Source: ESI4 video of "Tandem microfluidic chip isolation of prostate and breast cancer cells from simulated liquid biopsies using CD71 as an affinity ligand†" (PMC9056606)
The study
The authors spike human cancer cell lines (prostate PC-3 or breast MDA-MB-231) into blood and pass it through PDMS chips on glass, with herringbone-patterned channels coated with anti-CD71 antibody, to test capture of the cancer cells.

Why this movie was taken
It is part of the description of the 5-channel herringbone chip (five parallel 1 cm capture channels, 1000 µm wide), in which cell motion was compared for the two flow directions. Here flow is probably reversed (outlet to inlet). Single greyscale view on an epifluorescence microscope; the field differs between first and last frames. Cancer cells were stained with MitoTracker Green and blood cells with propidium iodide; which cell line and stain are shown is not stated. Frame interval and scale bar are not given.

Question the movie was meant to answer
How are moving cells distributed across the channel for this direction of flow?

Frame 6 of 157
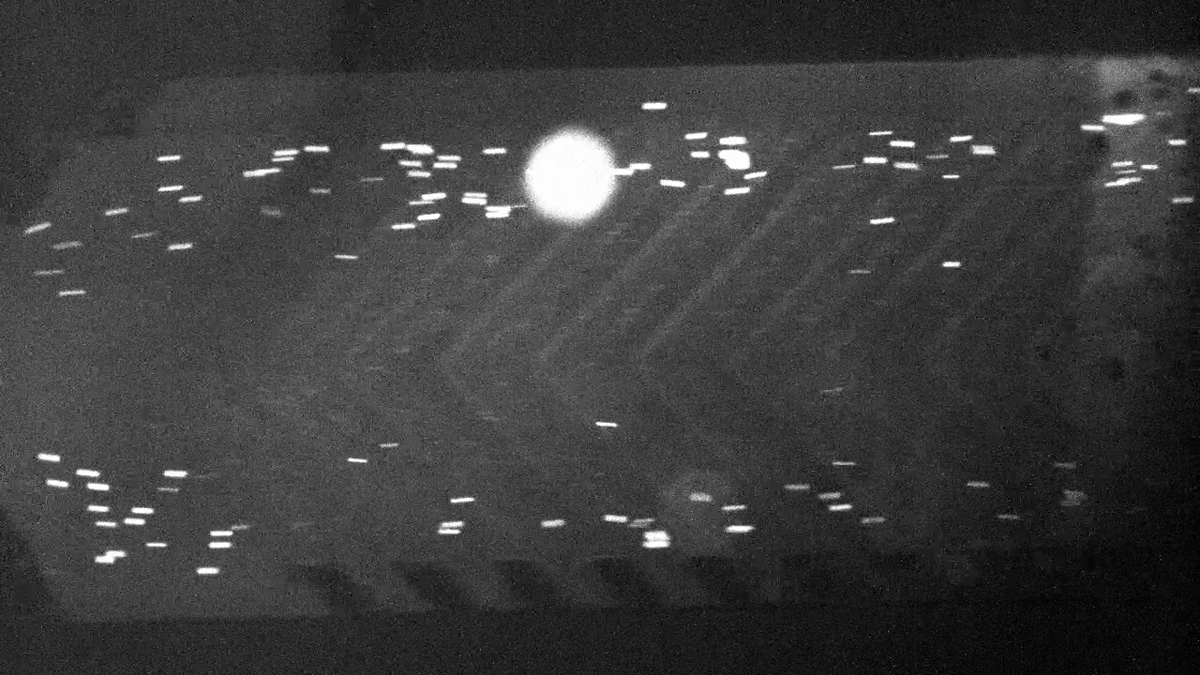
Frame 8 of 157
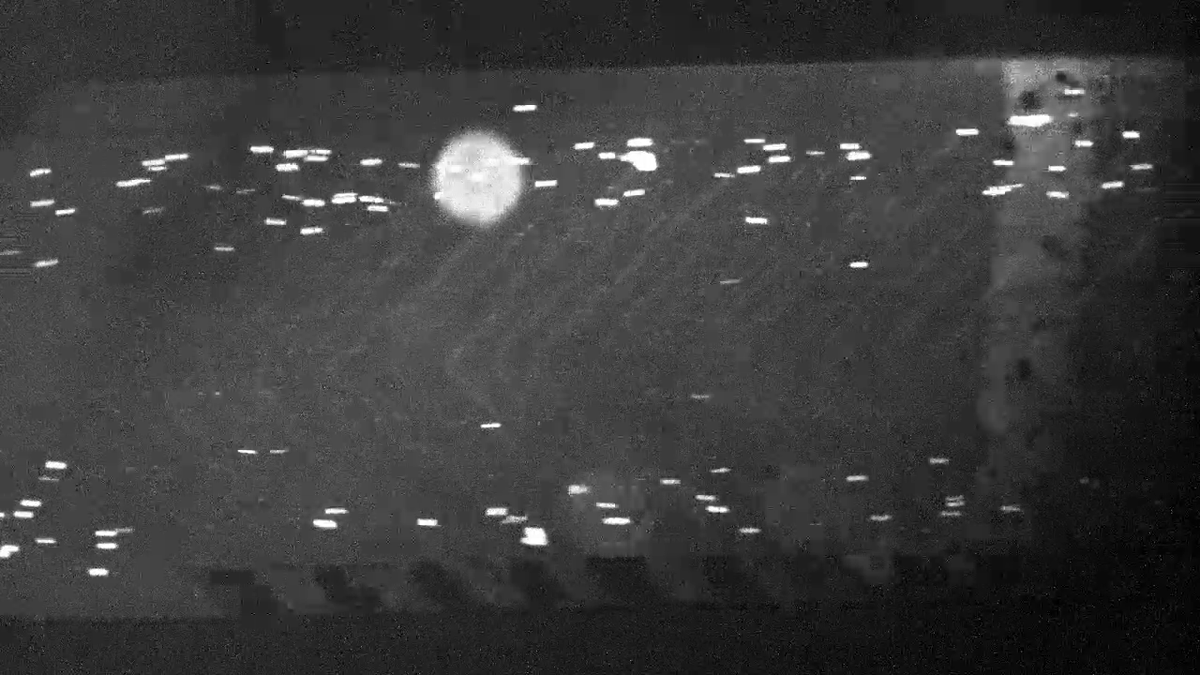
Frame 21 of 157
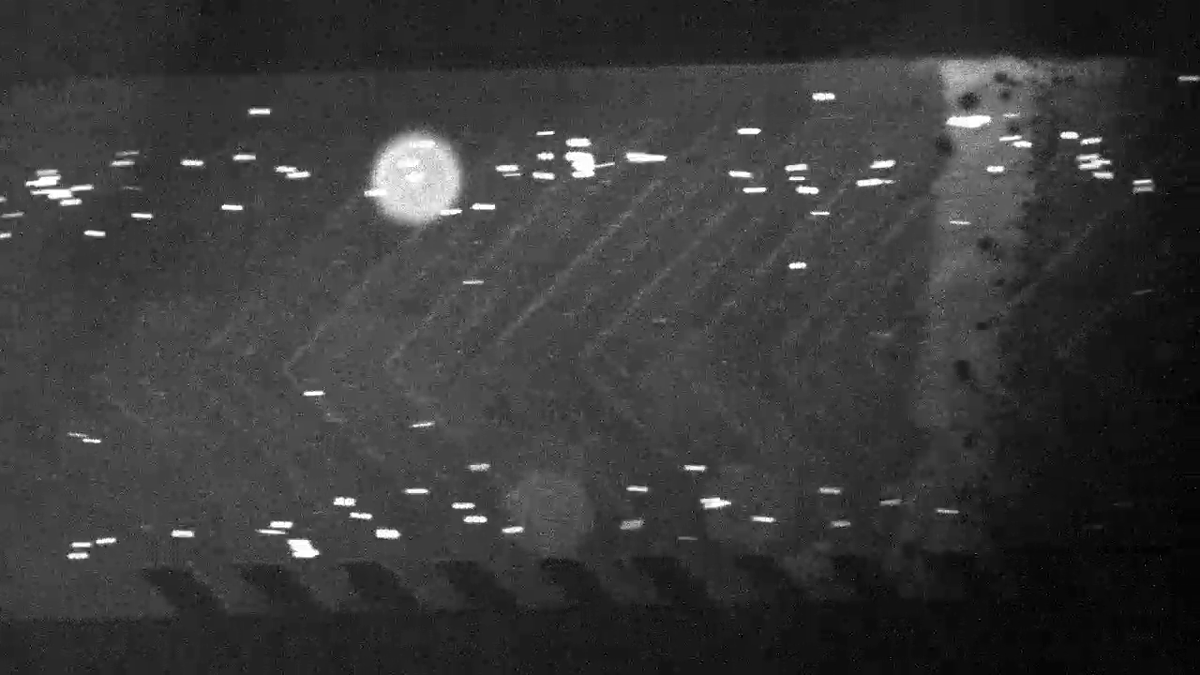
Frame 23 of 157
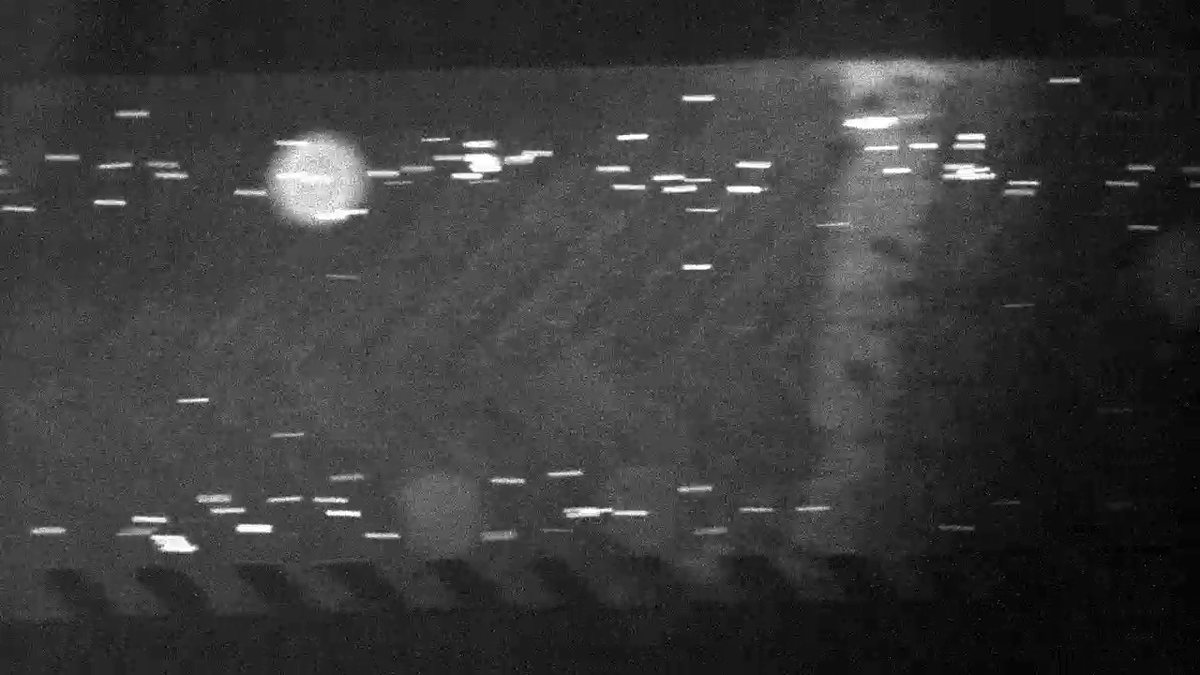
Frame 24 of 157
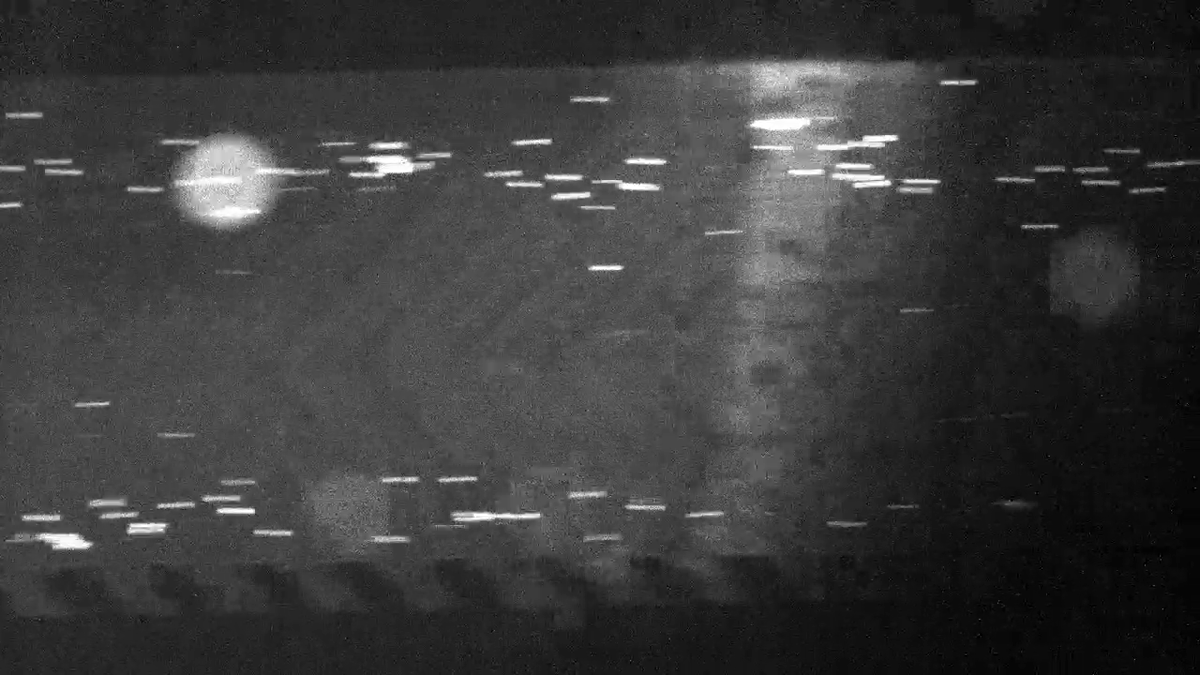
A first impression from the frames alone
A bright strip spans the lane like a deposit or coating boundary, and long-held cells sit on it. Seen: the strip runs from wall to wall and seems to stop at the lane edges. Its pits are sharp in the same still frames (9-18, 29-36) as the grooves, so it probably lies near the channel plane, unlike the blurred discs. The bright clump and at least two steady neighbours lie on it while other cells pass over. The lane background looks brighter downstream of the strip than upstream. Inference: it could be a dried meniscus, a coating front, or residue at the bond line that changes local adhesion. If so, capture surface quality varies along the lane, and some retention may reflect the strip rather than CD71 binding across the whole lane. Uneven illumination or gain changes could explain the background step, and other held cells lie off the strip.

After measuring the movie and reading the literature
Bright residue band near the chip's inlet
In both filmed flow directions (2 of 2 lanes) the capture lane has a bright, pitted band near the inlet, with the lane about twice as bright on the inlet side; it looks like residue left where liquid once stopped or dried, and there is no reliable sign that it holds more cells.

First, what could not be tested: what the band is made of, whether antibody differs across it, and how it formed. The one test of adhesion that could be repeated did not repeat.

The strip itself is real, in 2 of 2 PI flow movies. In the main movie it spans the lane from wall to wall, about 90 px wide. It is nearly clipped at the walls: inside it reads about 130-139 against 75-87 on its left, while the chip just outside changes by less than 10 levels. It moves with the grooves, though so does a blurred disc. Its edge is as sharp as the lane wall (10.3 against 8.5-10.9 px) and sharper than a dim disc (21.9 px). One bright disc is equally sharp, so focus alone does not settle the plane.

The background step is also real. Comparing the same camera pixels at different stage stops removes the fixed illumination pattern. The lane's excess over its surroundings is 30-36 on the inlet side and about 15 just after the strip has passed; later stops scatter around 10-22 with disc outliers.

The most useful control is s003. Another lane carries a matching strip: clean edge toward the inlet, speckled edge toward the outlet, the same pits and a similar step. Cells run in opposite directions in the two movies, yet the bright side is always the inlet side. So 'downstream' is right for this file, but filmed flow does not set it. Something left on the lane earlier is the simplest account.

What left it is inferred. The authors blow reagent out with air and store the chips, which could leave a stopped or drying front. The strips lean in opposite senses, and s001 shows a blurred arc, probably the seal edge; but its distance fits the s003 strip only. Dried reagent and PI-binding debris cannot be told apart.

The claim that the strip changes adhesion is not supported. Four of ten held objects sit on 15% of the lane length, p about 0.05, chosen afterwards and clustered. In s003 it is two of eight on 28%, p 0.70. Cells mostly cross at ordinary speed, though two of six in one window were slow. The cells are PI-stained white blood cells, so their retention is not the cancer-cell capture that the paper scores.

The paper does not mention the strip. Drying through PDMS and uneven coating are known concerns. This is an ordinary chip-preparation blemish, worth a labelled-antibody check and little more.

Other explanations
1. Illumination or gain step (5%): against, excess at fixed camera coordinates doubles only on the inlet side, and a beam bright enough to raise the lane 1.6-fold should raise the outside from about 35 to about 55, not 42. For: overall background declines slowly through the movie.
2. Optical image of the seal edge or a mark on the outer glass (10%): for, arc resemblance, small outside bump, and the bright disc is as sharp as the strip (10.9 px). Against, clipped at both walls in both lanes; the s001 arc is broad, dark, blurred and continues outside lanes.
3. Live bubble or meniscus (3%): against, cells cross it. First window 8 tracks near it -12.6 to -16.2 px/frame (median of all -13.7); second window 6 tracks -8.3 to -15.8 (median -12.8), two of them slow (-8.3, -9.2). Bubbles elsewhere have thick dark rims.
4. Coating front that alters capture (10%): main 4 of 10 held objects on 14.7% of the length, one-sided p 0.047, post hoc and clustered; s003 2 of 8 on 27.8%, p 0.70, part of its strip hidden by a saturated blob. Held counts are as high at stops far from the strip.
5. PI-binding DNA or debris from the sample: it is one form of residue and cannot be separated from dried reagent here.

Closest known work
PMC9056606 (opened): source; gives the air purge and PDMS sealing; does not report the band. Nearest for cause: PMC11050796 (opened, passages), water lost through PDMS dries and concentrates solutes in microfluidic devices; same physics proposed, but dye solutions and no capture lane. PMC10610996 (opened, passages): antibody re-injected in a capture chip for uniform distribution; same worry about uneven coating, no band. PMC9370329 (search abstract only): uneven edge deposits in drying drops. Seven searches found no paper showing this band in a herringbone capture chip; what is left as new is only this instance in 2 lanes.

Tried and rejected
Common motion as a depth test: a blurred disc moves with the grooves. Sharpness as a clean depth test: a first crude reading said discs were two to three times blurrier; refitting gave strip 10.3, wall 8.5-10.9, dim disc 21.9, but bright disc 10.9 px, so the claim was narrowed. Phase-correlation stage position in s003: biased by moving cells, so camera coordinates were used. Loose held-track counts: pits and debris count as held. Enrichment of held cells: borderline in main, absent in s003. Checks were script errors.

